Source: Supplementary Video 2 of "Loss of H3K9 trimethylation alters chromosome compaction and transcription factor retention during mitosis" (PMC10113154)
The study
The authors ask how a repressive histone mark, H3K9me3, which is laid down by the enzymes Suv39h1 and Suv39h2, relates to the structure of mitotic chromosomes and to the proteins found on them, in mouse embryonic stem cells and fibroblasts.

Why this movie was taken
It is the drug-treated half of a pair; the other movie shows cells given only the solvent DMSO. The mouse embryonic stem cells express Esrrb, a pluripotency-associated transcription factor, from its own gene as a fusion to tdTomato. They were treated with 100 nM chaetocin, an inhibitor of Suv39h1, for 24 h before imaging. DNA is stained with SiR-DNA (red). Three panels, left to right: green, red, and the two merged. The green is presumably Esrrb-tdTomato; the caption names only the red. Wide-field imaging, deconvolved; z-stacks were taken every 120 s. The printed clock (h:min:s) runs from 00:00:00 to 03:20:00. Scale bar 5 µm.

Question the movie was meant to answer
Where is Esrrb relative to the DNA in non-dividing and dividing cells treated with chaetocin, and how strong is its signal there?

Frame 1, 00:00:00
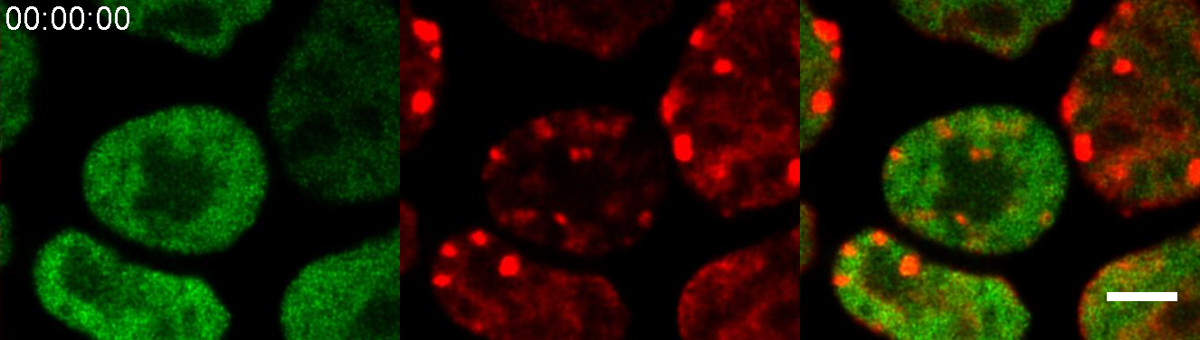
Most of these mouse embryonic stem cells are clearly in interphase: their nuclei are smooth-edged and hold large chromocenters. The central cell has no condensed chromosomes either, but its DNA lies in many small foci, so it may already be in late G2 or earliest prophase. Esrrb, an orphan nuclear receptor, binds DNA and sustains the pluripotency programme, and other work shows that it stays on chromosomes through mitosis [PMC10948359]. Suv39h1 and Suv39h2 deposit H3K9me3 mainly on pericentromeric satellite repeats, where it recruits HP1; repeats from several chromosomes cluster into chromocenters. SiR-DNA favours AT-rich DNA, so these appear as bright foci, many at the nuclear edge or beside nucleoli. Here chaetocin has had 24 h to lower H3K9me3, although it is not perfectly selective and the mark itself is not imaged. The test is whether Esrrb's association with DNA changes, especially once chromosomes condense.

For now, Esrrb-tdTomato (the presumed reporter) fills the nucleoplasm and is depleted from large, DNA-poor areas, probably nucleoli. It shows no concentration at chromocenters, which survive the treatment. The central nucleus stains weakly for DNA overall, so uneven dye uptake or focal plane could also explain its small foci. Esrrb varies between cells, being much lower in the large neighbour with bright chromocenters, in keeping with the heterogeneous Esrrb expression known in stem-cell cultures.

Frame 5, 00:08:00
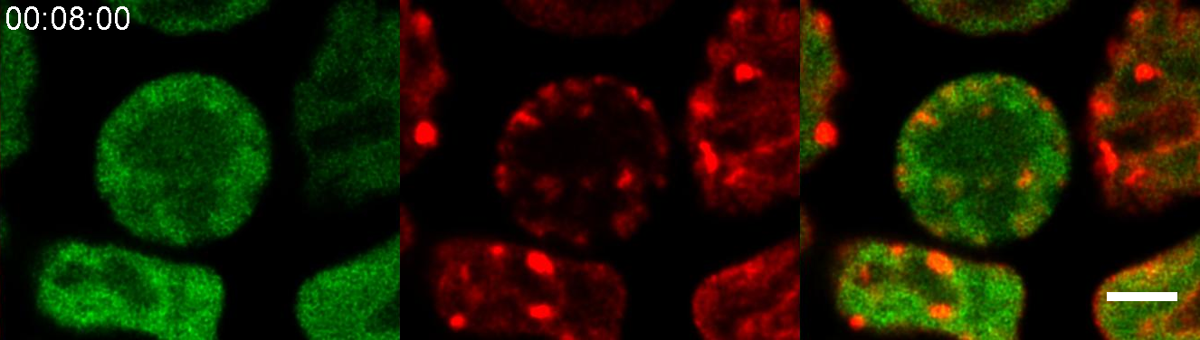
The central cell appears to be in prophase. Over eight minutes its nucleus rounds from an oval to nearly a circle, and its DNA gathers into discrete clumps, many against the nuclear rim, leaving a large DNA-poor interior. This fits condensin-driven compaction of chromosomes still tethered to the envelope, under rising Cdk1 activity.

Esrrb was smooth in the nucleoplasm and is now somewhat patchy, with denser areas that broadly overlap the DNA clumps, while a diffuse pool occupies the interior. The central void, about half as bright as the rim until 00:04:00, has blurred and partly filled by 00:08:00, probably because the nucleolus is disassembling and letting nucleoplasmic protein in. Esrrb still stops abruptly at the nuclear edge, so the envelope probably remains a barrier. The neighbours keep their large chromocenters and show no condensation; their shifting foci are probably nuclear movement or rotation through the focal plane.

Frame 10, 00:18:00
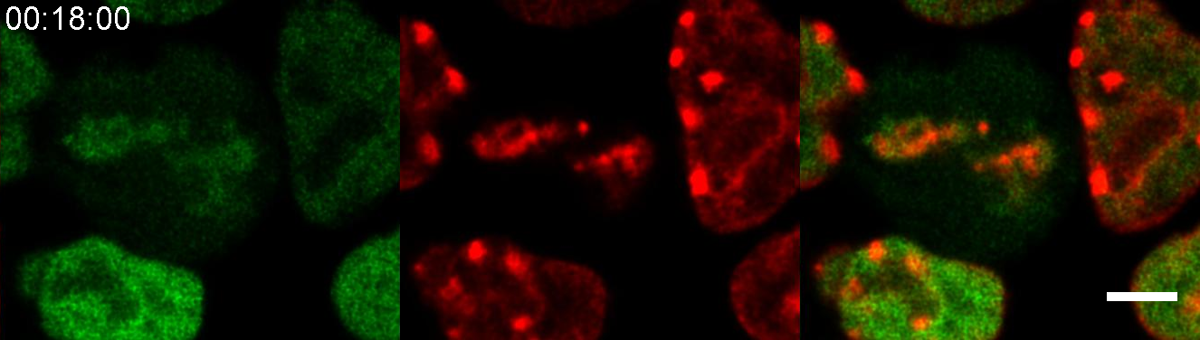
The central cell has broken down its nuclear envelope and is in prometaphase. Breakdown came between 00:08:00 and 00:10:00: within one interval the nuclear Esrrb signal drops sharply and a faint haze spreads beyond the old nuclear boundary, later filling the rounded cell. Neighbouring nuclei stay bright, so the drop is mostly the unbound pool diluting into the cytoplasm rather than bleaching.

The chromosomes then leave their rim arrangement, gather into two irregular masses by 00:14:00 and flatten into a rough, still broken band, presumably as spindle microtubules capture kinetochores and drive congression. The masses lie end to end, so this is not anaphase; the gap may be a ring of chromosomes around the spindle, cut by the focal plane.

Esrrb stays enriched on the chromosomes at roughly three times the cytoplasmic haze, so a fraction remains associated despite chaetocin; the exact ratio depends on how background was removed. It spreads along the chromosome bodies and, by 00:18:00, is only slightly higher where DNA is brightest, which is probably pericentromeric satellite DNA. Whether this retention is altered requires the DMSO movie.

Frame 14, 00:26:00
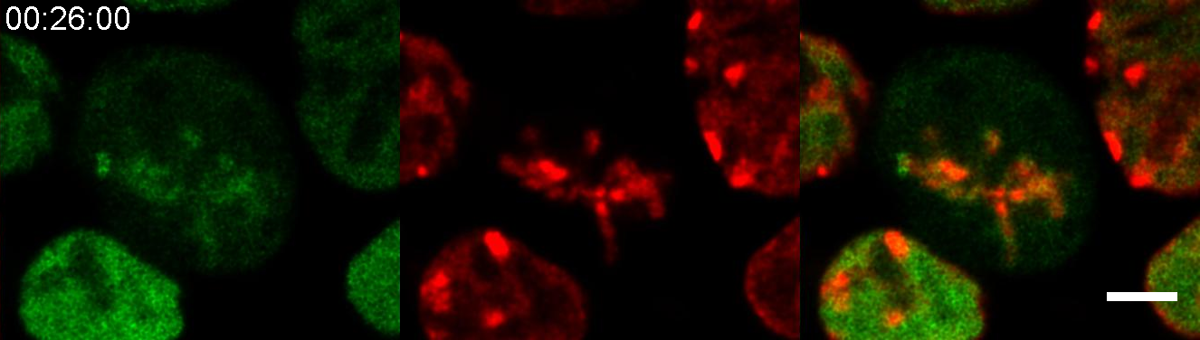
The cell is in late prometaphase, close to metaphase: its chromosomes form a plate but do not hold a tidy one. By 00:20:00 the two masses have joined into a nearly continuous band, probably as kinetochores attach to both poles. From 00:22:00 the band becomes ragged, with arms projecting from both faces and one chromatin piece apart from it at 00:26:00. Chromosome oscillation, incomplete congression or a plate tilting through the focal plane could each explain this. There is no separation into two sets, so anaphase has not begun.

One projecting chromosome keeps its bright DNA focus at the plate while its dimmer arm points away. Mouse chromosomes are telocentric, so this fits a pericentromere held at the equator with the arm pushed outward by polar ejection forces.

Esrrb follows the new arrangement, remaining about three times brighter on chromosomes than in the haze. About a quarter of the cell's Esrrb signal in this section lies on chromatin, so most of the protein is unbound or too dispersed to resolve. One spot at the plate's edge is Esrrb-rich but DNA-poor, again suggesting that Esrrb does not simply track satellite DNA.

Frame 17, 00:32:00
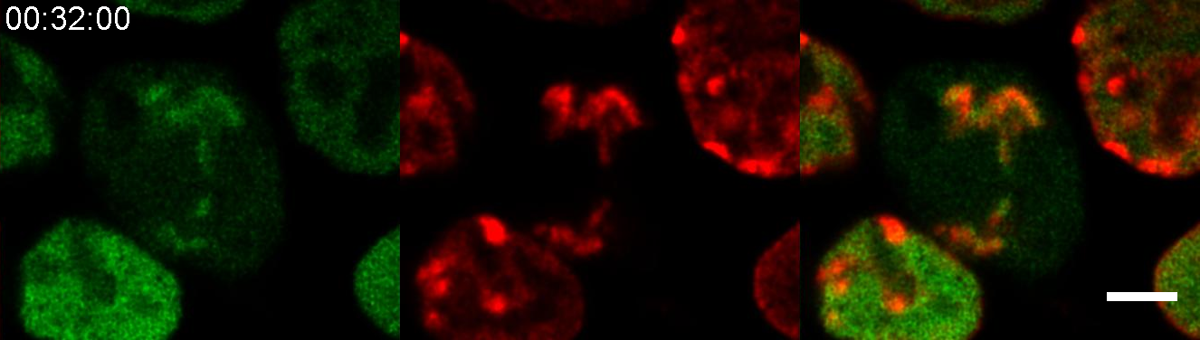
The cell has entered anaphase: the plate is still undivided at 00:28:00, sister chromatids are parting at 00:30:00, about 20 minutes after envelope breakdown, and by 00:32:00 the two sets lie about 10 µm apart. Such speed implies that APC/C has triggered securin and cyclin B destruction, freeing separase to cleave cohesin while spindle forces pull the sisters apart. At 00:30:00 bright DNA foci line the poleward edge of one set, with dimmer arms trailing behind, as expected for telocentric chromosomes led by their pericentromeres.

By 00:32:00 a trailing arm from each set points toward the other across a DNA-free gap. They may be sisters of one long chromosome; a bridge too thin to see cannot be excluded, and neither would by itself show a chaetocin effect.

Esrrb travels with both sets and the trailing arms, still about three times the cytoplasmic haze, so retention persists into anaphase. No cleavage furrow is evident yet.

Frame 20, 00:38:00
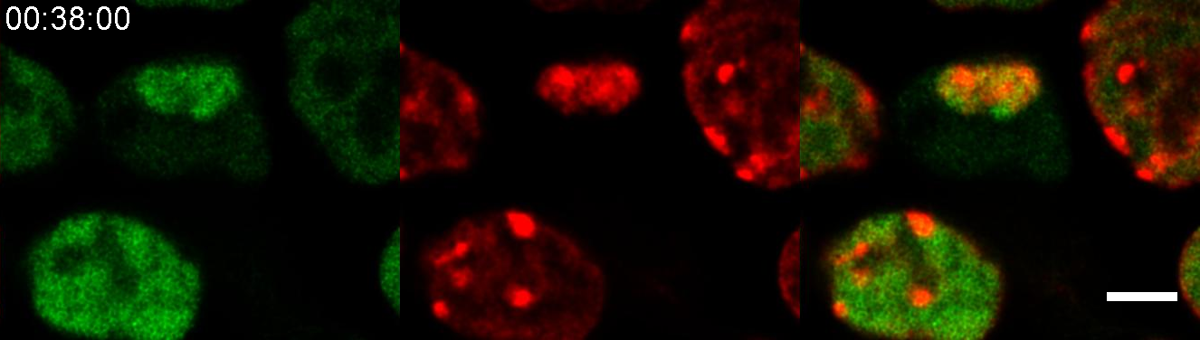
The cell has moved into telophase and is probably completing cytokinesis. At 00:34:00 Esrrb haze still fills one elongated cell; by 00:36:00 it ends at a new boundary near the former equator, suggesting that an actomyosin furrow has separated the daughters. The other chromosome set leaves the focal plane by 00:34:00, so tilting could exaggerate how abruptly the cell divided.

The remaining set packs into one compact mass, and its trailing arm shortens and is absorbed by 00:38:00. No chromatin bridge persists in this plane, favouring a long arm catching up.

Esrrb on this chromatin rises steadily from 00:32:00, by about 40% by 00:36:00, to some five times the cytoplasmic level. DNA signal per area rises by about 30% over the same time, so chromosome crowding accounts for most of the change. Esrrb per DNA also rises a little, which would fit rebinding as Cdk1 activity falls. The cytoplasmic haze barely dims, so large-scale import through a re-forming envelope is not yet evident. Esrrb reaches the DNA-dim, midzone-facing side, probably chromosome arms, and remains unconcentrated at the brightest DNA foci.

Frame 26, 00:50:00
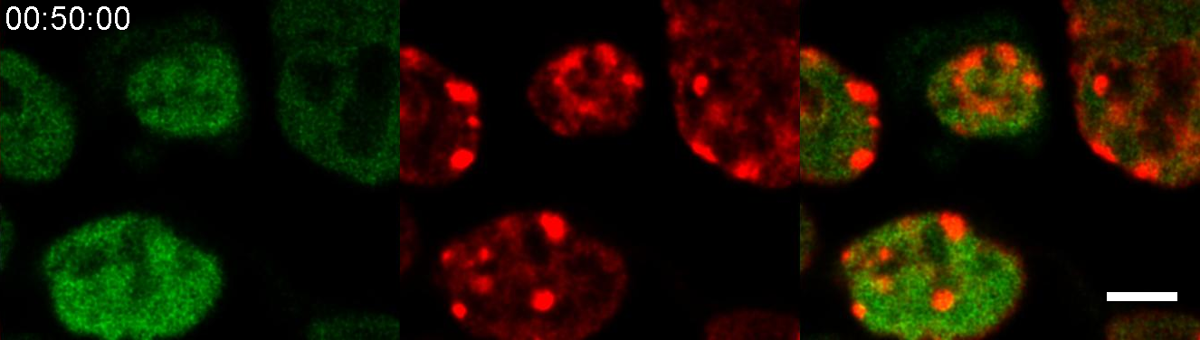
The daughter cell is leaving telophase for early G1 and rebuilding an interphase nucleus. Its compact chromatin swells steadily, mostly in its short axis, from about 8 by 4 µm to 8 by 6.5 µm, as expected when condensin-driven compaction is reversed and a sealed envelope takes up protein and water. From 00:44:00 a DNA-poor cavity opens inside, flanked by bright DNA foci, and by 00:50:00 more foci line the nuclear edge. The cavity is probably a nucleolus re-forming, with satellite repeats gathering around it into young chromocenters, still smaller than those of the neighbours. Chaetocin therefore does not prevent this regrouping here.

Esrrb dims by about a third as the chromatin expands, lowest around 00:44:00 to 00:46:00. A neighbour dims only about 10% then, so the dip is mostly dilution, which supports crowding as a main cause of the strong telophase signal. The cytoplasmic haze holds steady through 00:48:00 and then falls by 00:50:00 as nuclear Esrrb begins to recover, which fits nuclear import starting to dominate. Esrrb now fills the nucleus to a defined edge, with weaker patches in the interior, and remains unconcentrated at the DNA foci.

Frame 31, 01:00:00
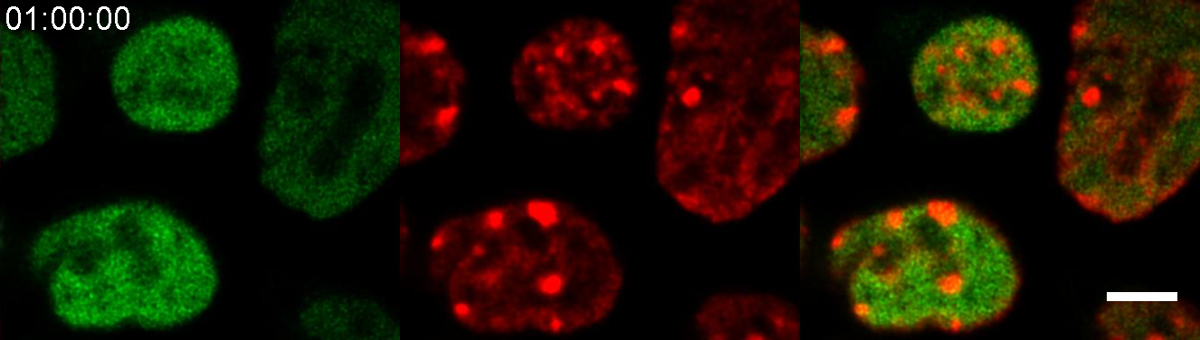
The daughter cell is continuing its early G1 nuclear growth, with the nucleus widening from roughly 8 by 6.5 µm to 9 by 8.5 µm. Esrrb rises by about 30% even as the nucleus enlarges, and its residual cytoplasmic haze drains away step by step until it is almost gone at 01:00:00. Dilution alone would dim the nucleus, so continued import through a sealed envelope is the likely cause, perhaps with new synthesis. The bottom neighbour brightens only slightly, arguing against a general imaging change, though focus could contribute.

The DNA breaks up into many small foci scattered through the interior, probably pericentromeric clusters not yet merged into large chromocenters like the neighbours'. The single DNA-poor cavity becomes harder to follow, but Esrrb-weak patches remain in the interior throughout, so several small nucleoli may be re-forming. Esrrb remains unconcentrated at DNA foci.

The large, Esrrb-low neighbour folds briefly: a cleft poor in Esrrb and DNA cuts in from its flank at 00:52:00, is widest at 00:56:00 to 00:58:00 and is largely closed by 01:00:00, a transient infolding or a fold moving through the plane. Chromocenters vanish and appear in interphase neighbours, most likely as these nuclei shift through the focal plane; none shows condensation.

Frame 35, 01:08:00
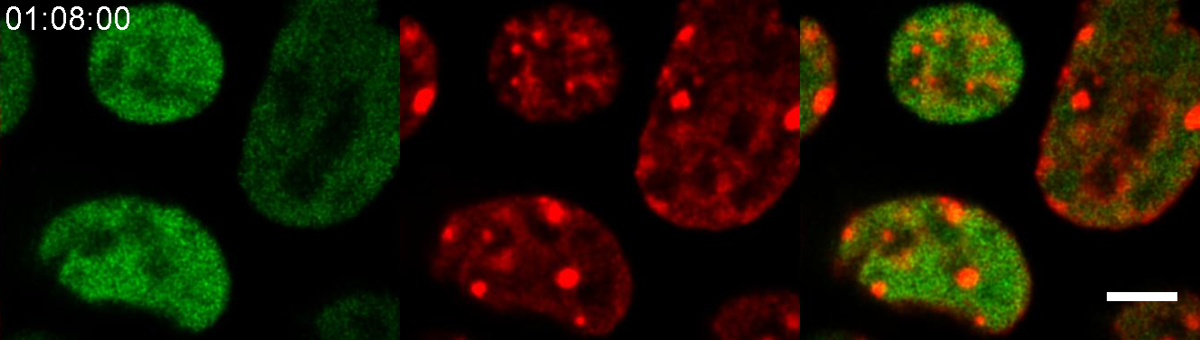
The daughter nucleus is still maturing in early G1, now more slowly: it widens only slightly, to about 10 by 8.5 µm, and keeps its strong Esrrb signal. Import therefore probably continues roughly in step with growth, though a small change in focus could do the same. The Esrrb-weak interior patches become more distinct by 01:08:00, where DNA is also sparse. By then small, rounder DNA foci flank one such patch against a dimmer chromatin background. This fits nucleoli re-forming with satellite clusters settling around them while chromosome arms decondense, but no nucleolar marker confirms it. Esrrb still shows no enrichment at the foci.

The bottom neighbour's nucleus bends into a kidney shape, its shallow notch broadening mainly between 01:04:00 and 01:06:00, while its Esrrb and large chromocenters persist. Cytoskeletal force or pressure from an unseen neighbour may be deforming it; its chromatin shows no mitotic condensation.

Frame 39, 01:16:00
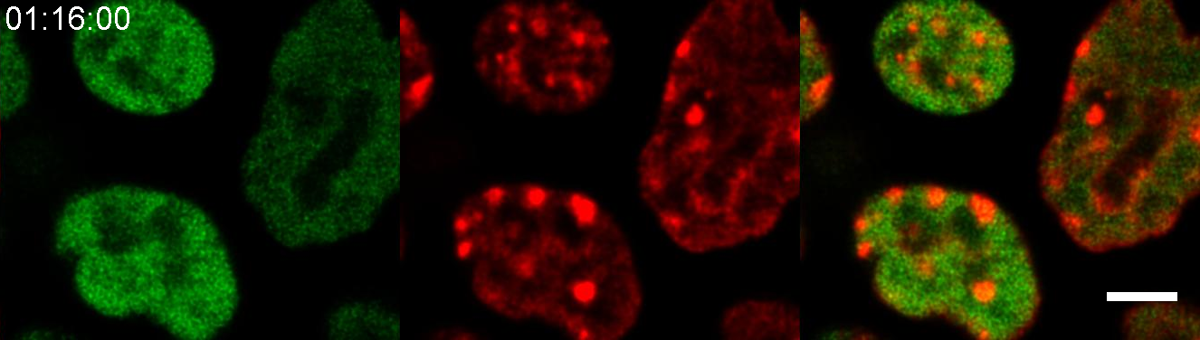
The daughter nucleus stays in early G1 and is nearly steady: it becomes a tilted oval of about the same size, its Esrrb remains strong, and its DNA foci are still small and many. Merging into large chromocenters is therefore slower than the nuclear swelling was. Its Esrrb-poor interior patches are more distinct by 01:16:00, which favours re-forming nucleoli, still without a marker.

The bottom neighbour's nucleus partly regains its fullness as its broad notch fills in, while a narrower cleft on its flank persists. The deformation was therefore at least partly reversible, as expected if a changing outside force acts on it. Several chromocenters appear along its edge by 01:10:00 and then persist, while another fades. This is too quick for new assembly, so rotation or tilting through the focal plane is likelier. Beneath these foci lie rounded areas poor in both DNA and Esrrb, probably nucleoli. Esrrb overlaps the chromocenters themselves at roughly nucleoplasmic levels, neither clearly enriched nor excluded.

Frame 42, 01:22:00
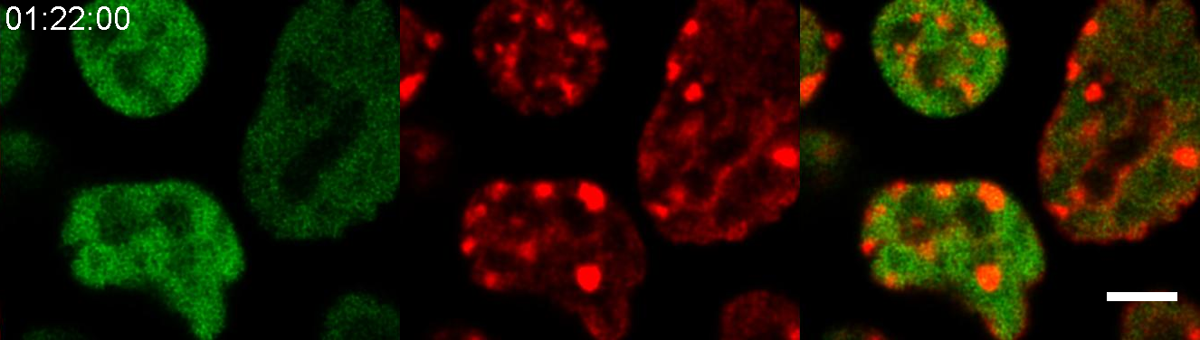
The bottom neighbour's nucleus is being deformed again, so its partial recovery by 01:16:00 was temporary. Between 01:18:00 and 01:22:00 the broad notch deepens and the adjoining lobe narrows into a tapered tail, with a constriction also forming on its opposite side by 01:20:00. Indentation from two sides suggests squeezing or pulling by the cytoskeleton or a neighbouring cell, though tilting through the focal plane could contribute. The chromocenters along the far edge, the large one near the tail's base and the nucleolus-like areas largely keep their arrangement, so the nucleus bends without reorganising its chromatin. Esrrb fills the tail too, ending at the nuclear edge, with no visible leak that would suggest rupture.

The daughter nucleus rounds up slightly but otherwise remains in early G1. Its Esrrb-poor interior patches persist, bordered by small DNA foci, strengthening the nucleolus interpretation. Esrrb still does not concentrate at those foci, which have not visibly merged into large chromocenters.

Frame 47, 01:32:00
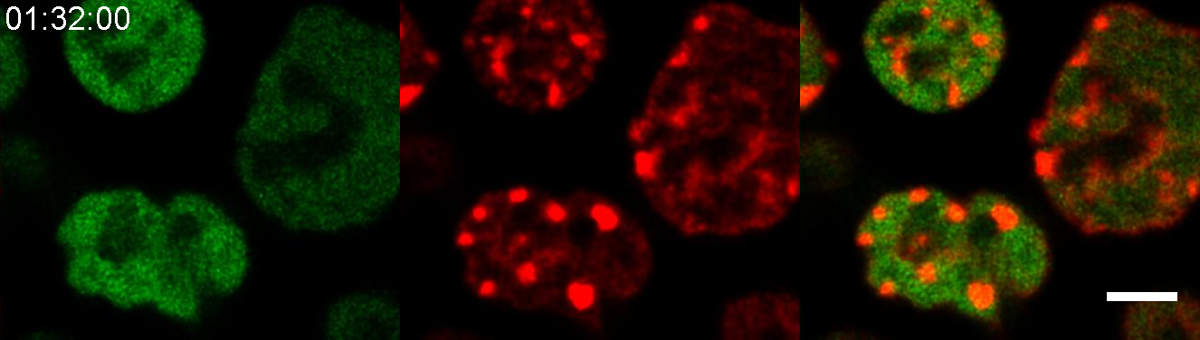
The bottom neighbour's nucleus changes shape once more. Its tapered tail shortens and is mostly gone by 01:28:00, either drawn back into the nuclear body or tilted out of the focal plane. From 01:28:00 a new cleft then opens on the opposite side, between two chromocenters, leaving two lobes. Shifting indentations fit changing cytoskeletal or neighbour forces on a soft nucleus, and no single pinch site persists. The main chromocenters and nucleolus-like areas keep their relative order, and Esrrb still stops at the nuclear edge, so there is again no sign of rupture. These two lobes are not mitosis, because no chromosomes have condensed.

The large, Esrrb-low neighbour's edge chromocenters and nucleolus-like area change outline together, so rotation through the focal plane is likelier than rebuilding.

The daughter nucleus stays in early G1 with Esrrb little changed. Its DNA foci look somewhat fewer and more distinct by 01:32:00, possibly the first chromocenter merging, but no fusion is seen directly and focus could explain it.

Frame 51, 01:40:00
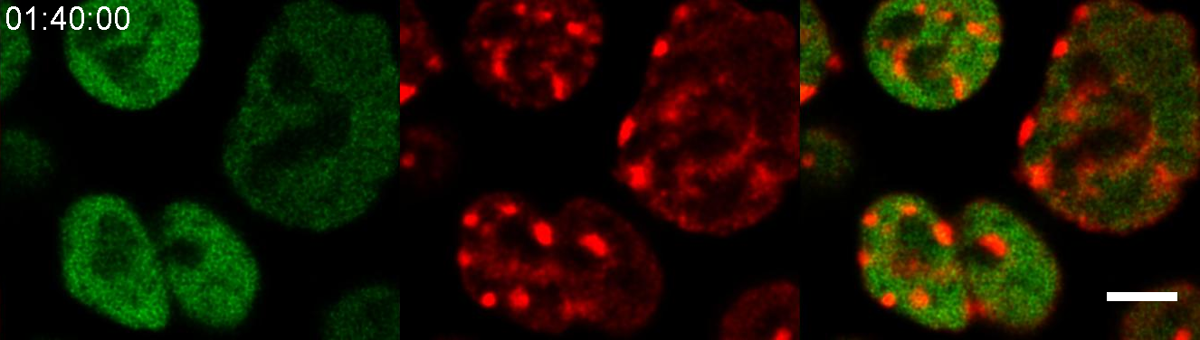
The bottom neighbour's nucleus now looks almost divided in this plane. The cleft that opened by 01:32:00 deepens and meets an indentation on the opposite side, and by 01:40:00 a narrow Esrrb-poor seam runs between two smooth lobes. No chromosomes have condensed and the large chromocenters persist in both lobes, so this is not mitosis. The lobes may still join above or below the plane, with the envelope folded deeply between them. Alternatively, they may be two closely pressed nuclei, so my earlier reading of one nucleus repeatedly deformed is now less certain. Esrrb is about equally bright in both lobes, which fits either a shared nucleus or similar sister nuclei. The large chromocenter at the seam's base shrinks and fades from 01:38:00, more likely leaving focus than dissolving.

The daughter nucleus stays in early G1: its Esrrb-poor, nucleolus-like areas persist beside DNA foci that still show no Esrrb enrichment. The possible chromocenter merging noted at 01:32:00 has not clearly advanced.

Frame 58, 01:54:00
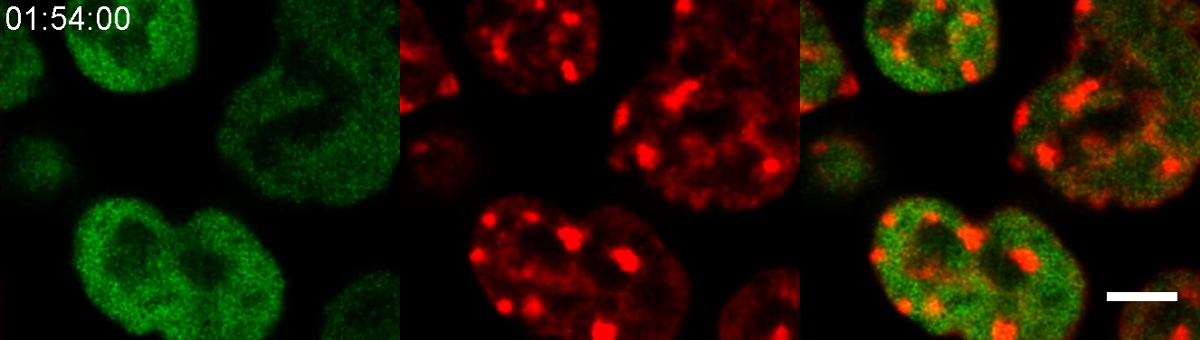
The bottom neighbour's two lobes prove to be one nucleus. The Esrrb-poor seam shortens from 01:42:00, and by 01:48:00 Esrrb and chromatin run continuously between the lobes, leaving only shallow notches. A deep envelope fold that opened out or moved out of the plane explains this better than two pressed nuclei, so the doubt raised at 01:40:00 largely falls away. The chromocenter at the seam's base is back by 01:44:00 and bright by 01:46:00, supporting the view that it had left focus rather than dissolved.

The large, Esrrb-low neighbour now bends as well, with one flank clearly concave by 01:48:00 and more so by 01:54:00. A chromocenter at its edge comes to lie slightly inward, leaving a small, dim chromatin protrusion outside it by 01:50:00 to 01:54:00. This could be a nuclear bleb or a fold seen in section; nothing shows rupture or links it to chaetocin.

The daughter nucleus remains in G1, with Esrrb-poor interior areas and no Esrrb enrichment at DNA foci. Some foci look larger, but merging is still not seen directly.

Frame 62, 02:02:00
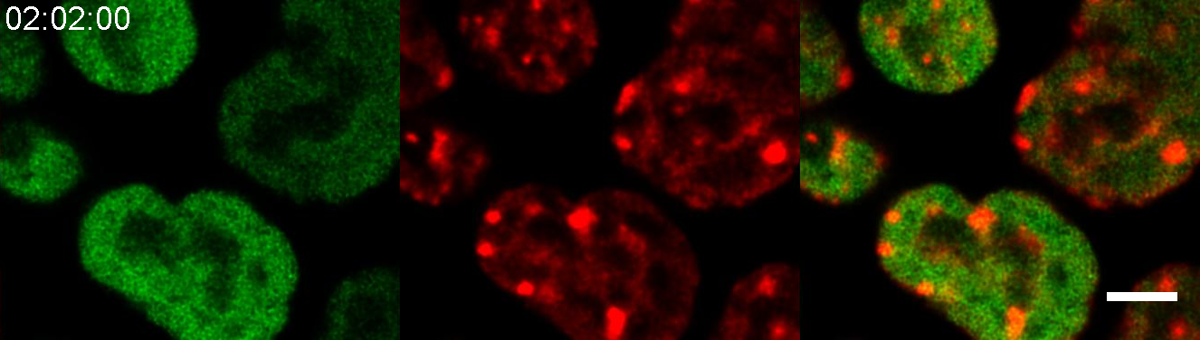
The interphase nuclei keep their organisation, and the clearest change is a small nucleus at the left entering the optical section. It is faint and blurred at 01:54:00, then grows in area and Esrrb signal over the next eight minutes; its DNA foci turn bright mostly in the last two, beside an Esrrb-poor, nucleolus-like area. Chromocenters fade in other nuclei over the same step, so a focal shift is likelier than new Esrrb synthesis or chromatin assembly. It could be the sister daughter lost at 00:34:00, but nothing links them.

The large, Esrrb-low neighbour's protrusion brightens into a compact focus by 01:56:00 and ends at a smoother rim by 02:02:00. It was therefore probably a peripheral chromocenter in an envelope fold, rather than a chromatin bleb. The bottom nucleus stays joined, its notch still holding a chromocenter.

The daughter's foci look smaller and dimmer again by 02:02:00. Its DNA signal in the section falls overall at the same time, so focus is changing their apparent size and neither merging nor its reversal can be read from this step. Esrrb still does not concentrate at DNA foci.

